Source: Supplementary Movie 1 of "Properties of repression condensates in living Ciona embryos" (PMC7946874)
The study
The authors electroporate fertilised eggs of the sea squirt Ciona with plasmids encoding fluorescent fusion proteins, then film nuclei in the living embryos to see how nuclear proteins, mainly transcriptional repressors, are distributed and behave over time.

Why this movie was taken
It is a proof-of-principle test of the imaging assay on a well-known nuclear compartment, the nucleolus, before turning to repressors. Wild-type embryos express Fibrillarin, an integral nucleolar protein, fused to mNeonGreen (Fbl::mNg, green), and histone H2B fused to mCherry (H2b::mCh, magenta, marking chromatin). The paper's transgenes are driven in ectodermal cells by the Sox1/2/3 enhancer, from about the 110-cell stage. No drug or mutation is mentioned. Single panel, both colours merged; each frame is a maximum intensity confocal projection. The recording spans a full mitosis. The printed clock is in minutes relative to metaphase (0), running from -12 to 27; the methods give 6.6 s per frame for the time courses. Scale bar 2 µm.

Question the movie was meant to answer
How, if at all, do the number, size, brightness and position of the Fibrillarin-labelled structures change over the cell cycle?

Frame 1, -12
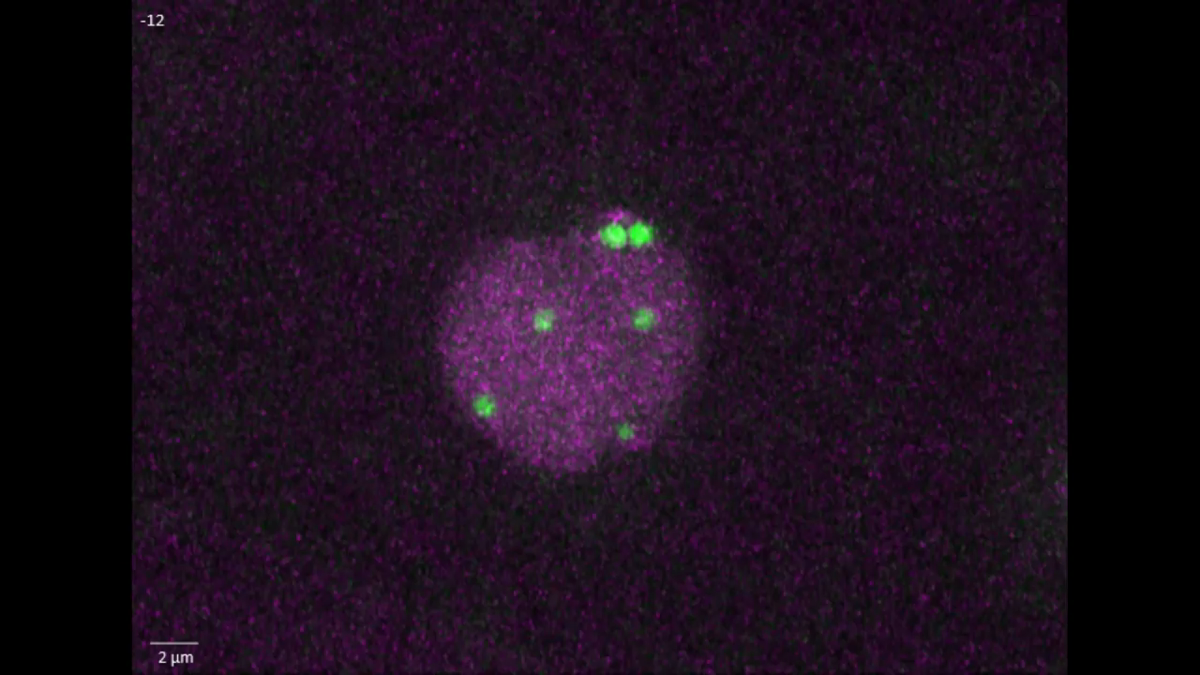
This is the nucleus of one cell in a living Ciona embryo, probably ectodermal given the driver. H2B::mCherry marks its chromatin, and Fibrillarin::mNeonGreen its nucleoli. Fibrillarin is the methyltransferase of box C/D snoRNPs, which modify and help process ribosomal RNA. In other systems it concentrates in the dense fibrillar component, where nascent rRNA and multivalent protein-RNA interactions help hold a liquid-like, membraneless body together. Such bodies can fuse and exchange molecules with the nucleoplasm, and they commonly disassemble when mitotic kinases shut down RNA polymerase I. The movie asks how these assemblies behave through one division.

Twelve minutes before metaphase, the cell is still in interphase, probably late: H2B is spread through a rounded nucleus about 10-11 µm across, with no condensed chromosomes resolved. Fibrillarin is concentrated in six discrete, roundish bodies. A fainter pool fills the nucleoplasm at about twice the cytoplasmic level, so the bodies have a soluble reserve to exchange with. Two neighbouring bodies at the nuclear edge, each about 1 µm wide, are the brightest, and a small patch of denser H2B beside them could be nucleolus-associated heterochromatin. The other four are smaller and dimmer. Ciona carries its 18S/28S rRNA genes on the short arms of three chromosomes (PMC6836712), so a diploid nucleus has six such sites; one body per rDNA site would give six, but no rDNA marker tests this. The pair could be about to fuse or simply be neighbours; projection hides their separation in depth.

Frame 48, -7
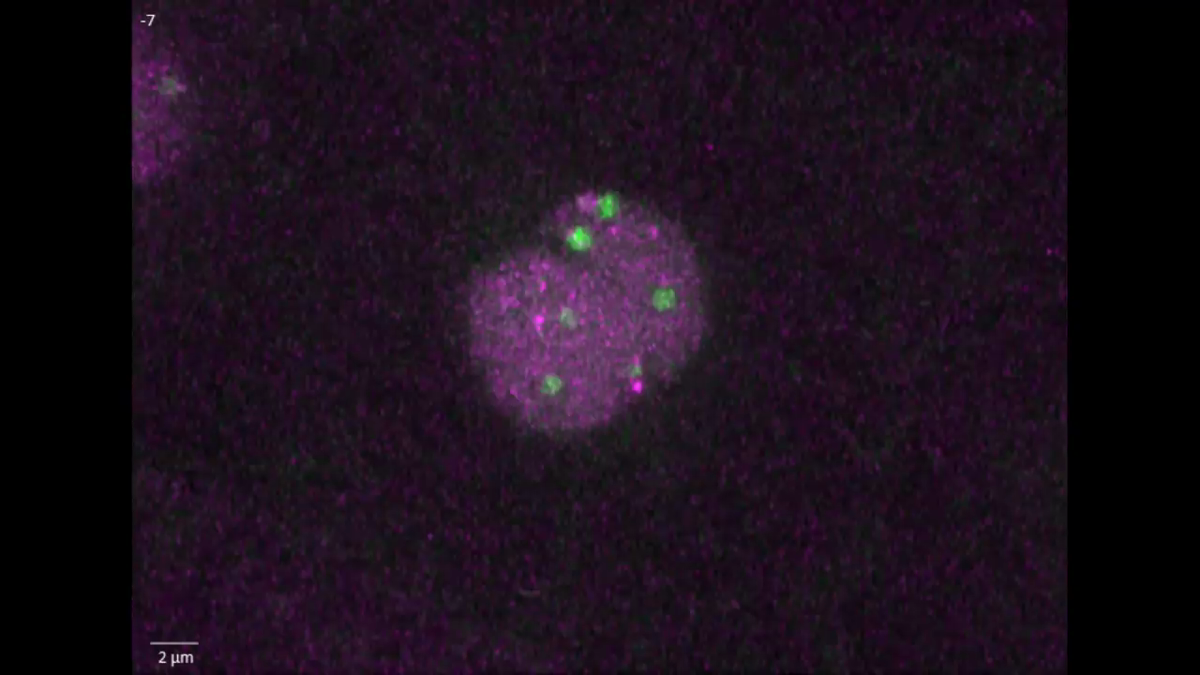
The cell is probably entering prophase, and its nucleoli are just starting to lose Fibrillarin as its chromatin begins to condense. H2B, nearly even before, now shows small dense foci within a still-bounded nucleus. All six Fibrillarin bodies persist without fusing or splitting. They stay bright until about -8 and have lost only about a fifth of their average brightness by -7, with little change in size; the smaller bodies dip most, and these dips partly recover from frame to frame, so they are more likely depth than loss. H2B has not faded in parallel. Meanwhile the nucleoplasmic Fibrillarin pool rises by about a third between -12 and -8, so the protein is not yet leaving the nucleus; reporter synthesis and import, with perhaps some release from the bodies, could feed it. Rising Cdk1 activity, which represses RNA polymerase I in other cells, may be beginning to weaken the RNA-protein scaffold.

The bright pair has moved from about 1.1 to 1.8 µm apart, arguing against imminent fusion. Dense H2B stays beside both the pair and the smallest body while the nucleus turns and deforms, which strengthens the case for nucleolus-associated heterochromatin.

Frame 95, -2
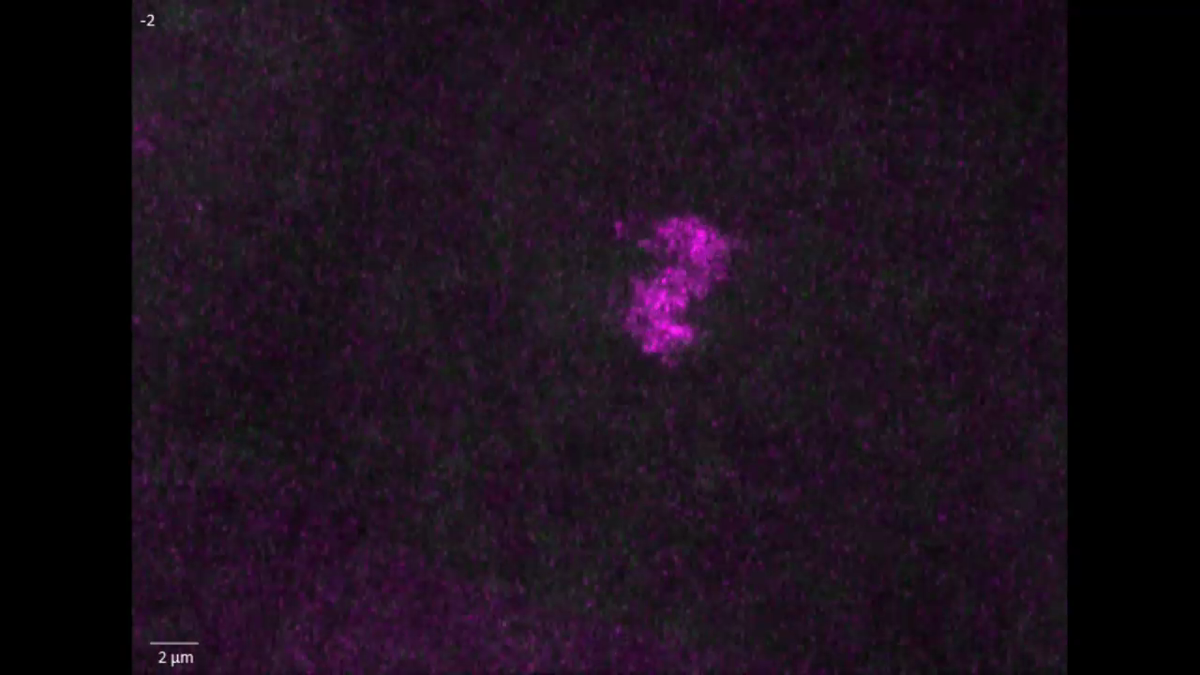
The cell has dismantled its visible nucleoli, emptied its nuclear Fibrillarin pool and entered prometaphase. The bright pair holds until about -6, then fades sharply by -5; the smaller bodies fade unevenly, three are still faintly visible near -4, and one last remnant sits beside the condensing chromosomes at -3 before vanishing by about -2. The bodies mostly pale in place at similar width, without visible fusion or fission, suggesting that Fibrillarin leaves a weakening scaffold.

The nucleoplasmic pool does not swell as the bodies dissolve. It follows them down about a minute later and loses roughly three quarters of its excess over cytoplasm by -3.5, while H2B still fills a rounded outline. H2B is bound to chromatin, so that outline does not prove a sealed envelope: in chicken cells the envelope leaks early in prophase, and pre-rRNA processing factors leave chromatin before RNA polymerase I (PMC8823707). The bodies therefore probably begin to dissolve first, with early envelope leakage draining what they release. H2B turns thread-like near -4, and its rounded outline goes by -3, the likely time of full breakdown. Chromosome clumps then gather into a bent mass about 6 µm long, probably as spindle microtubules align them.

Cytoplasmic Fibrillarin signal rises by about a quarter from -6 to -2, which supports dilution into the much larger cytoplasm, though some degradation is not excluded. Some mammalian Fibrillarin coats mitotic chromosomes; no coat is detectable here.

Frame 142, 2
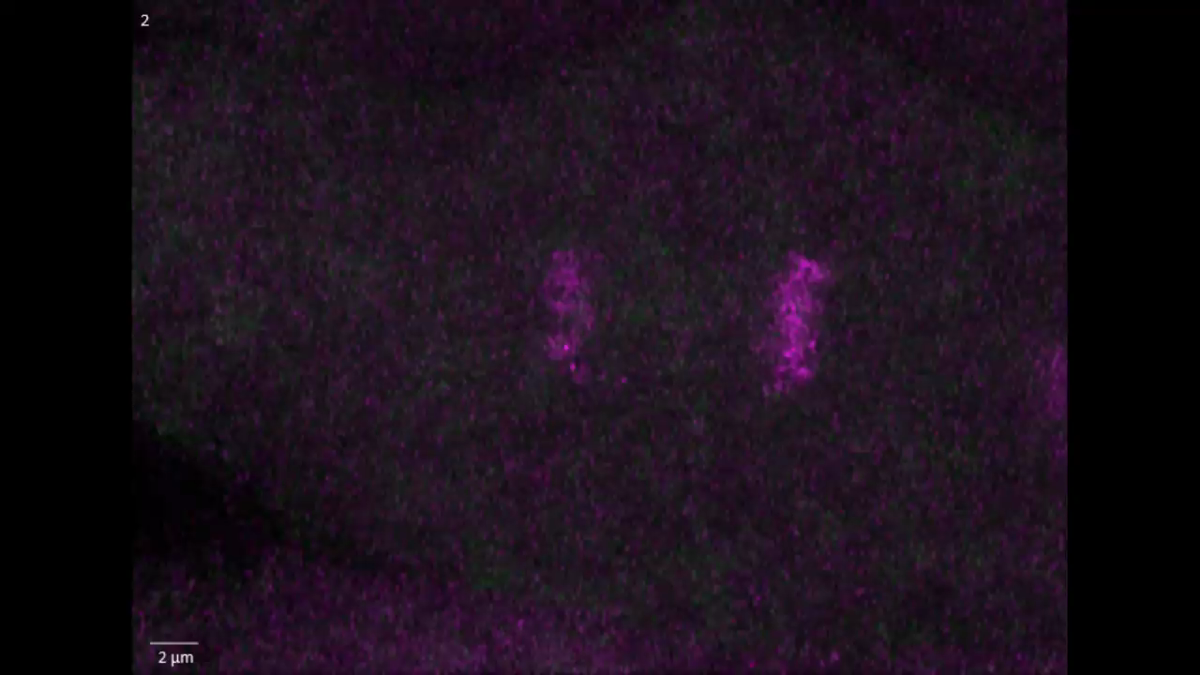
The cell aligns its chromosomes at metaphase and separates the sister chromatids, with no nucleolar body visible throughout. The bent chromosome mass straightens by about -1 and tightens around 0 into a plate roughly 7 µm long, presumably as opposing kinetochore-microtubule pulls balance. Still around 0 the plate broadens and loosens, probably at anaphase onset, when APC/C-triggered separase cleaves cohesin in other cells. Two parallel chromatin sets are about 7 µm apart by 1 and 9.5 µm by 2, so separation is fast, then slows. Kinetochore-fibre shortening and spindle elongation could both contribute, but without labelled poles they cannot be told apart.

Fibrillarin shows no coat or foci on either set: its signal over the brightest chromatin is hardly above the surrounding cytoplasm, so no visible nucleolar remnant travels with the chromosomes. Averaged over the cytoplasm, the signal holds near its raised late-prophase level, which fits a dispersed pool kept through mitosis. One chromatin set looks dimmer, more likely from spindle tilt in depth than from unequal segregation. Nucleoli have not yet begun to re-form.

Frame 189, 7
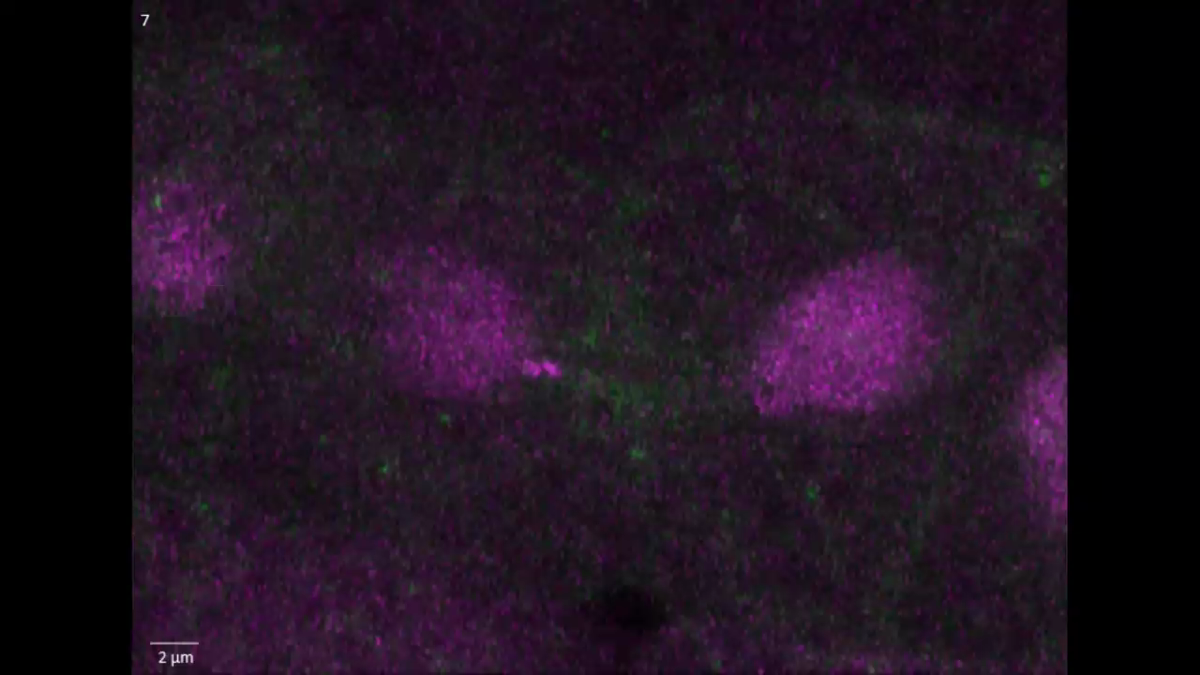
The cell completes telophase and rebuilds two daughter nuclei, still without nucleoli. H2B rounds into lumpy masses by 4, becomes smooth and bounded by about 6, and fills nuclei 6-7 µm across by 7, about 16 µm apart. Chromosomes are probably decondensing as Cdk1 activity falls, with the envelope resealing and import swelling each nucleus. From 4 to 5 a furrow cuts between them.

Segregation is not perfectly clean: faint H2B strands lag in the midzone at 4. Two compact fragments then part at roughly 2.5 µm/min, one toward each daughter, and reach the nuclear edges between 6 and 7. Late-resolving sister chromatin could do this, as could electroporated plasmid DNA packaged with histone; neither is marked. Their small, paired delivery does not explain the earlier dimmer set.

Fibrillarin forms no definite body in either nucleus, but one nucleus, the brighter in H2B, already holds more diffuse Fibrillarin than the cytoplasm around it by 6-7, suggesting that import has resumed there; the other barely exceeds its surroundings, partly perhaps because it lies deeper. A faint Fibrillarin haze lies between the nuclei from about 5, stronger than in the rest of the cytoplasm, perhaps a dispersed pool in the organelle-poor spindle midzone or foci like those derived from nucleoli in mammalian cells.

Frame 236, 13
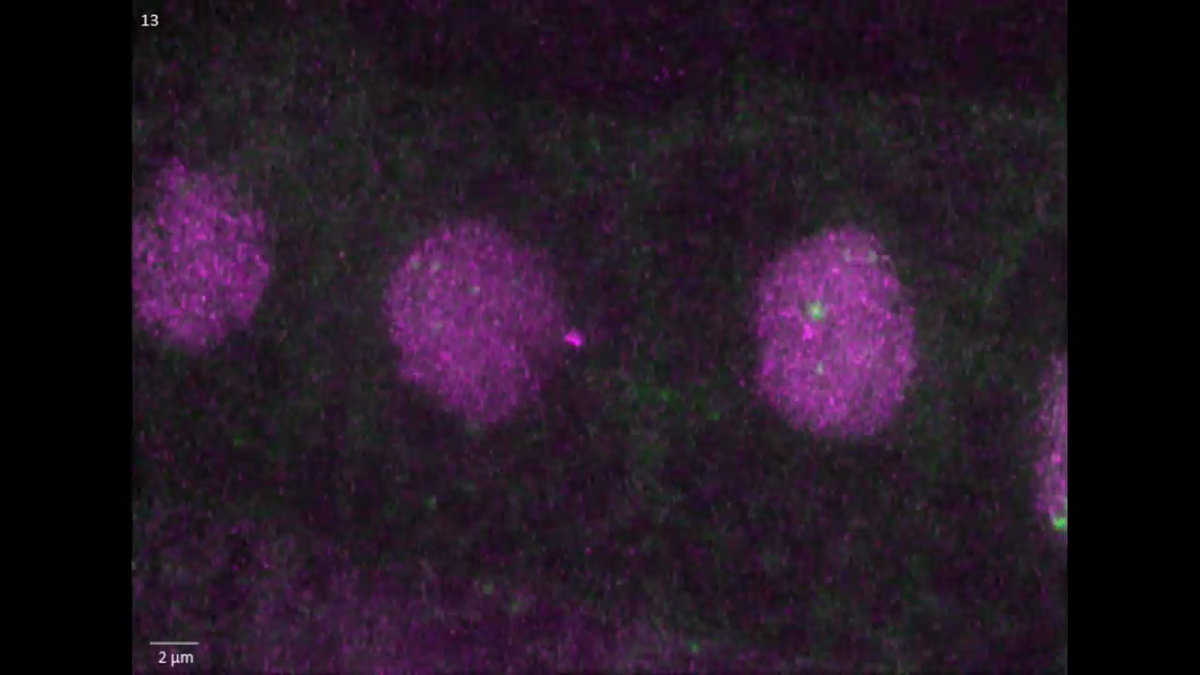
The daughter cells enter interphase and begin rebuilding nucleoli, one about three minutes ahead of the other. In the first, Fibrillarin condenses into a definite focus by 9, which grows to about 0.6-0.8 µm wide by 13. A second focus roughly 2.4 µm away and a faint pair at the nuclear edge follow from about 10-11, giving four sites by 13. Its sister shows a first speck near 12 and three or four faint ones at 13 that recur from frame to frame in the same arrangement. The bodies appear within chromatin rather than arriving as visible particles, and diffuse nuclear Fibrillarin rises steadily around them. Each daughter's first foci appear when this pool reaches a similar level, which fits Fibrillarin condensing on seeds, probably rDNA where RNA polymerase I restarts, once enough has been imported. The sister's nucleus is also dimmer in H2B, so depth could exaggerate its lag. Dense H2B lies beside the first focus by 13, as it did beside the old nucleoli.

Both nuclei round up and lengthen to 8-9 µm as import and decondensation probably continue. One H2B fragment is not absorbed: its nucleus is drawn to a point toward it until about 11, then rounds off and leaves it outside, micronucleus-like. The other fragment can no longer be distinguished, so it may have merged.

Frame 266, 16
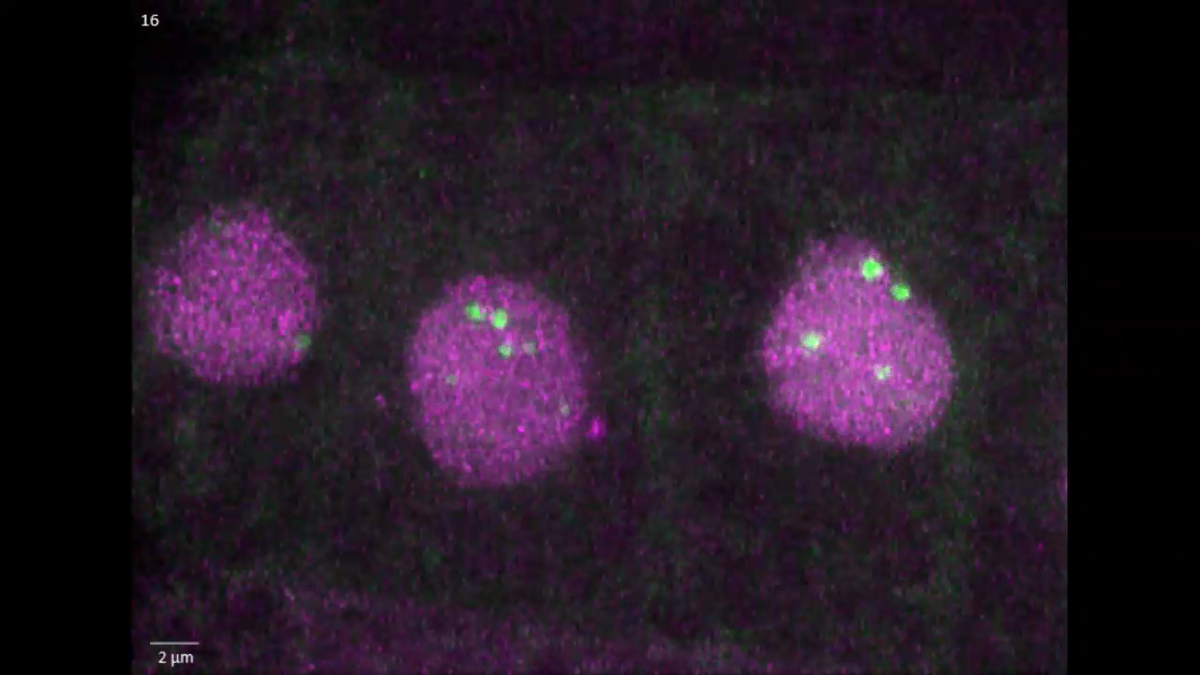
Both daughters enlarge nucleoli at several sites at once, and the slower sister catches up. The sister's faint foci of 13 become a distinct pair by 14-15, about 1 µm apart and bright by 16; it then has six bodies, unequal in brightness. In the other daughter three foci line up along the nuclear edge by 14, making five bodies in all. Around 15 the two nearest neighbours in that row touch, look elongated, and become one brighter, round body within about 20 seconds. It stays single through 16, so this is probably an early nucleolar fusion, though overlap in depth is not excluded. The count falls from five to four, leaving an edge pair that rivals the first focus in brightness.

Elsewhere the bodies mostly intensify individually, supporting local condensation of Fibrillarin on seeds. Diffuse nuclear Fibrillarin rises by about 40% in both nuclei from 13 to 16, so ongoing import probably supplies them. Six bodies in the sister match both the mother nucleus and the six 18S/28S rDNA sites expected in a diploid Ciona nucleus (PMC6836712), so chromosomal sites may set the pattern, but nothing here marks them.

Dense H2B beside the first focus is no longer distinct, weakening the heterochromatin link. The excluded H2B fragment persists without detectable Fibrillarin.

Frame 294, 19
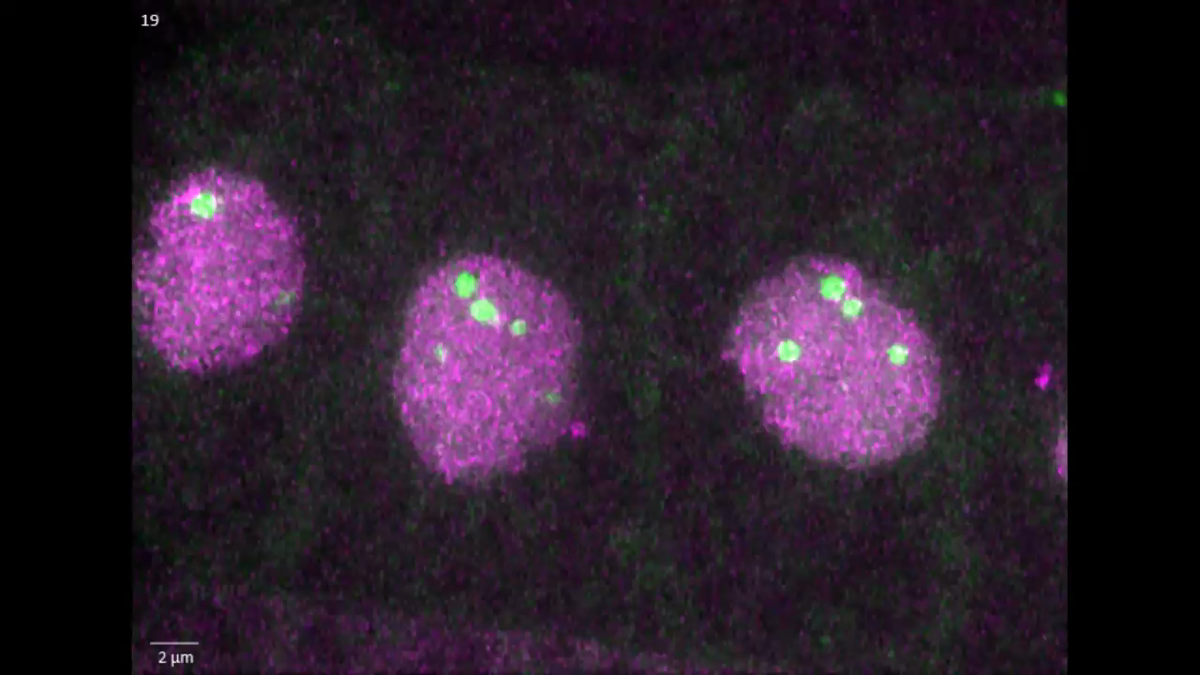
Both daughters have moved from seeding nucleoli to growing them, as Fibrillarin keeps joining existing bodies. In the daughter that began first, all four bodies persist and even out in brightness, the dimmest catching up. Its edge pair draws from about 1.6 to 1.2 µm apart without fusing. In its sister, the leading pair thickens to around 1 µm, about the size of the mother's largest. Two small neighbours there crowd together and appear as one near 17-18, then come apart again; one passes against a member of the leading pair, so that by 19 this looks like a single elongated body and only five are resolved. Because the small bodies had just separated, overlap in depth or brief contact in a turning nucleus explains this better than coalescence. Diffuse nuclear Fibrillarin also keeps rising in both nuclei, so import, together with continued rRNA synthesis, probably feeds the growth.

The bodies do not hold fixed positions: two in the first daughter swing from about 3.2 to 2.1 and then 4.6 µm apart, probably mainly through nuclear rotation.

A neighbouring nucleus gains a full-size body in well under a minute, far faster than growth here, so it probably turned or drifted into the imaged volume.

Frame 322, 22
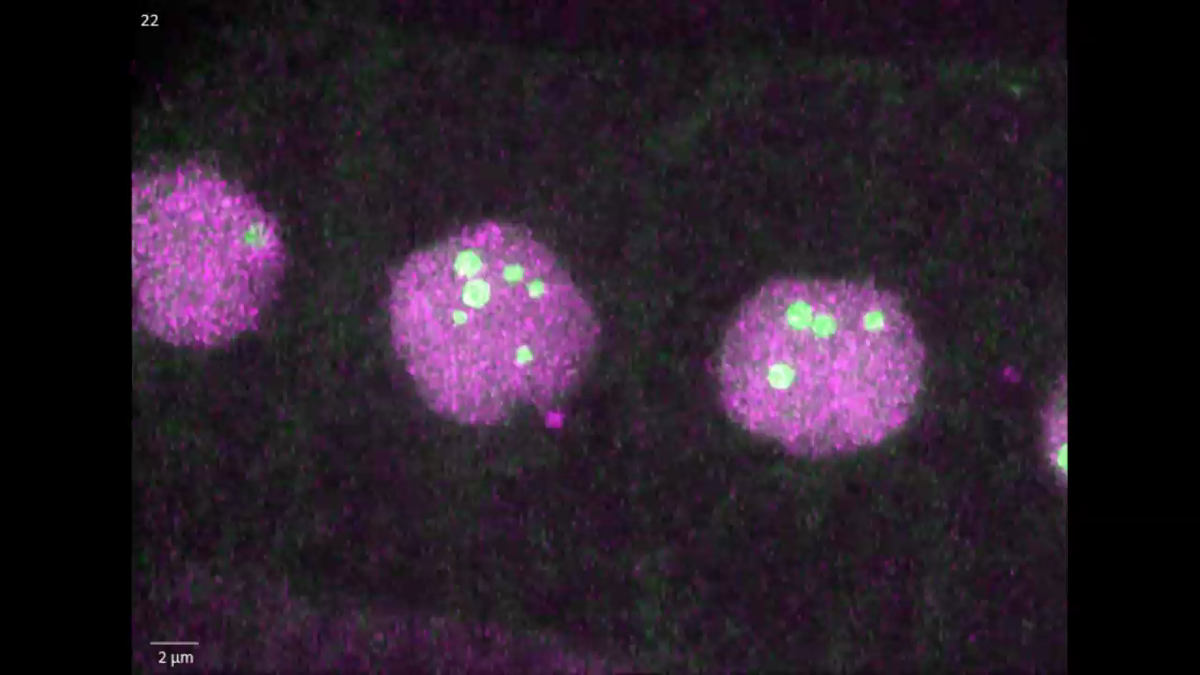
The daughters keep enlarging their nucleoli while holding their number steady, so growth now comes mainly from Fibrillarin joining existing bodies, not from new seeding or merging. In the sister that started later, the leading pair reaches about 1.1-1.2 µm, slightly wider than the mother's largest, and the smaller bodies brighten, including one barely visible at 19. Its elongated body parts into a leading body and a small one within the first minute, so six are resolved again by 20 and no fusion had occurred. Diffuse nuclear Fibrillarin continues to climb in both nuclei, and resumed rRNA synthesis probably helps convert it into larger bodies.

In the other daughter, all four bodies persist. One swings to about 0.9 µm from the edge pair near 20, then about 2 µm away within a minute, probably as the nucleus rocks. Its edge pair stays about 1.2 µm apart, almost touching yet distinct. Anchoring to separate chromosomal sites could prevent fusion, as could a depth gap.

The excluded H2B fragment still sits beside a notch in its nucleus, without detectable Fibrillarin.

